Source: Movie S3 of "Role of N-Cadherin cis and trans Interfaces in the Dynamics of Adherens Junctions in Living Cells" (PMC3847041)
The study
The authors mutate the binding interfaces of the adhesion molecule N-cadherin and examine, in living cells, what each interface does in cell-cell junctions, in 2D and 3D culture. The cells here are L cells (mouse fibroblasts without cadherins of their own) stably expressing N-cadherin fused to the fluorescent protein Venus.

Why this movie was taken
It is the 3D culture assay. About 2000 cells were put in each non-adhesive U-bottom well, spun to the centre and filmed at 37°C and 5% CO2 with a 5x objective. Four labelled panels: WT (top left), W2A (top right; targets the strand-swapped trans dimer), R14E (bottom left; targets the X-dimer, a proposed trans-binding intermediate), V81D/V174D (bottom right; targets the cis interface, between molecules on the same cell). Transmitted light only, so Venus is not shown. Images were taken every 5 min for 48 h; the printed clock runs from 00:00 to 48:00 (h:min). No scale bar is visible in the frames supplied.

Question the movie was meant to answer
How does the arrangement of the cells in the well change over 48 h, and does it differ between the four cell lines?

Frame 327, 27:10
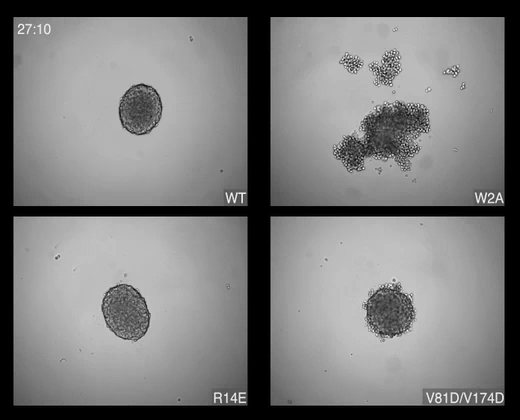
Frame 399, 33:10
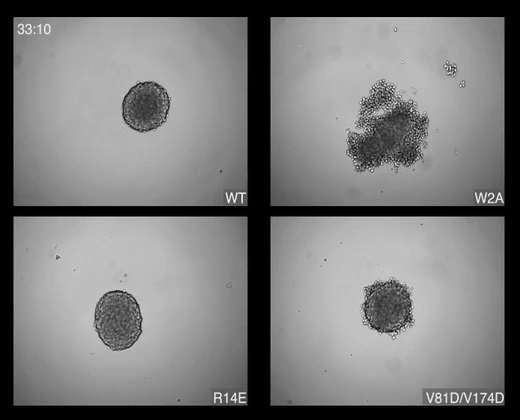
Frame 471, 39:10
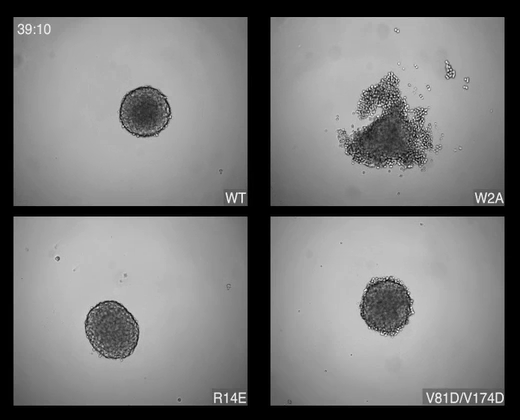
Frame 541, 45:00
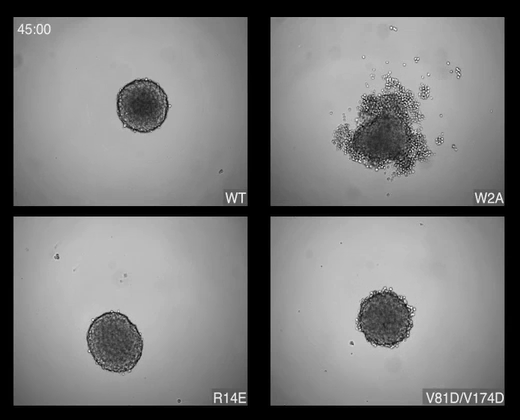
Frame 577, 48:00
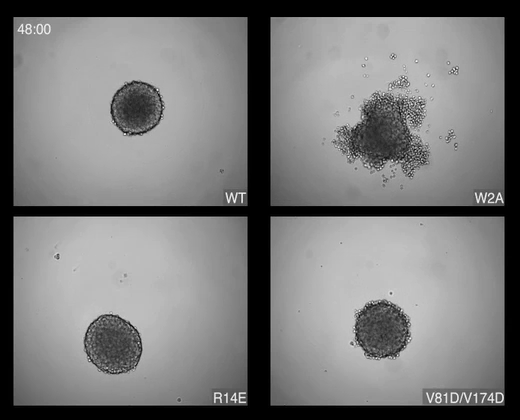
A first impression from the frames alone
W2A aggregation partly reverses late: the edge disperses while the core stays dense. Seen: at 34:15 the mass is relatively gathered. From about 35:35 onward its flanks become ragged, isolated cells increase around it, and a dark core persists to 48:00 with a fairly abrupt core-to-halo transition. This is more than slow aggregation, because the edge loses integrity after earlier gathering. Inference: the core may be a subset with more adhesion or many neighbours sharing load. The edge may lose adhesion by cadherin shedding, depletion of medium, death, division or active motility. Passive rolling of loose cells on the well is another possibility.

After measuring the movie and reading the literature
One weakly sticking cell clump frays late
In the single filmed well of cells with the W2A mutation in N-cadherin, the clump is most compact at about 34-35 h and then gets a more ragged outline and about twice as many loose cells and small clumps around a lasting dark core, but very little material leaves it and its area grows only as much as that of the other clumps.

N-cadherin binds neighbours mainly by swapping a tryptophan strand. W2A removes the swap, and the paper says these cells make an aggregate but no spheroid. The first reader saw the W2A clump come partly undone after 34 h.

The limits come first. This is one W2A well, and no other movie can test it. Tracking does not show that detachment begins late: long tracks start beside the mass 7 times in the 6.6 h before 34 h, then 7 times in 6.9 h and 8 in 6.6 h. More tracks start away from the mass than beside it, and at least 6 of the 15 late beside-mass starts were already free cells. The reference period is the most compact one, solidity partly recovers, and its final value resembles that at 12-20 h. There is no steady outward flow.

What is seen is a change of outline and surroundings. Solidity goes from 0.92 to 0.86, roundness from 0.77 to 0.66, and separate objects from 9 to 19, whereas object number is flat in the other three panels. Across 20 h, 22 long tracks start beside the W2A mass, against 0, 3 and 0 in WT, R14E and V81D/V174D. Two multi-cell separations are plain: a right-hand strand, most of which comes back, and a top tip that remains almost separate.

Dispersal is too strong a word. Material off the mass is 6-7% of cell area, and total area grows 15%, like WT (15%), R14E (14%) and V81D/V174D (13%). The core persists with an edge that was already sharp. At moderate darkness it does not enlarge while the border gains 24%; the darkest part, however, gains 16-18%, as much as the clump itself, though less than in WT or V81D/V174D.

My reading is a weakly bound, growing clump that keeps rearranging and accumulates loose cells. That weak adhesion is the cause, and division the source of area, is inferred. Adhesive subpopulations, late loss of cadherin, medium depletion and edge death remain untested; fixed W2A samples show no brighter centre.

The paper prints the ragged endpoint and plots mean roundness of nine W2A wells, which drifts slightly down within error (0.32 at 20 h, 0.27 at 48 h) and is called unchanged. Its roundness comes from size-selected objects, so small free clusters do not enter it. The nearest other case opened is the loose cloud around an adhesive core in mixed ES-cell aggregates.

The observation is modest and expected of poorly adhesive cells. Replicate wells with cell counts, Venus and viability would decide whether the border takes most of the growth.

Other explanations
1. Wandering of outline around a maximum, with no change of state. For: unchanged beside-mass start rate, partial recovery of solidity, similar solidity earlier, no outward flow. Against: object number climbs through 9.7, 13.7, 17.4 and stays high. About 0.25; overlaps the main account. 
2. High-cadherin core and low-cadherin edge. For: lasting core border; a loose cloud of E-cadherin-null ES cells around an adhesive core in PMC7788919. Against: fixed W2A samples show no brighter centre and some of the brightest cells at the edge, though in other wells. About 0.08. 
3. Adhesion lost late through medium depletion or shedding. For: late timing of the outline change. Against: the 3 other panels keep compacting, and the detachment proxy does not rise; W2A could still be more sensitive. About 0.05. 
4. Death at the edge. For: dark specks below the mass. Against: many free cells stay bright and move or merge. No viability dye, so not excluded. About 0.05. 
5. Stage drift or display: rejected for the outline, about 0.02. Focus explains some new specks. Passive rolling is not excluded.

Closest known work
Nearest: PMC3847041 (source, opened): the same movie; W2A fails to form a spheroid, endpoint and mean roundness shown. Left as new: only the description of late outline loosening in this one well, with area growth matching the other panels. 
PMC7788919 (opened, passages): loose cloud of E-cadherin-null ES cells around an adhesive core. Same: core and halo. Differs: two mixed lines. 
PMC6137025 (opened, passages): ovarian cancer cultures release single cells and clusters. Same: both modes of detachment. Differs: carcinoma, no cadherin interface mutant. 
PMC7787963 (opened, passages): PKN2-depleted fibroblasts aggregate in U-bottom wells with delayed compaction, linked to N-cadherin. Same: assay. Differs: no late fraying in the passages read. 
PMC1929068 (abstract seen in search, not opened): ovarian spheroid disaggregation.

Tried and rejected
Late rise in detachment: not found by tracking. 15 detachments against 9 returns: withdrawn as a count, since at least 6 of 15 were already free earlier. Bulk outward spreading: no consistent flow. Expansion beyond growth: none in total area, although convex area grew x1.21. A core that does not grow at all: cut-off dependent. A new core border: profile about unchanged. General late loosening: V81D/V174D outline is slightly rougher after 44 h (roundness 0.86 to 0.81) but by eye has the same fringe. First loose masks were replaced by tighter ones.

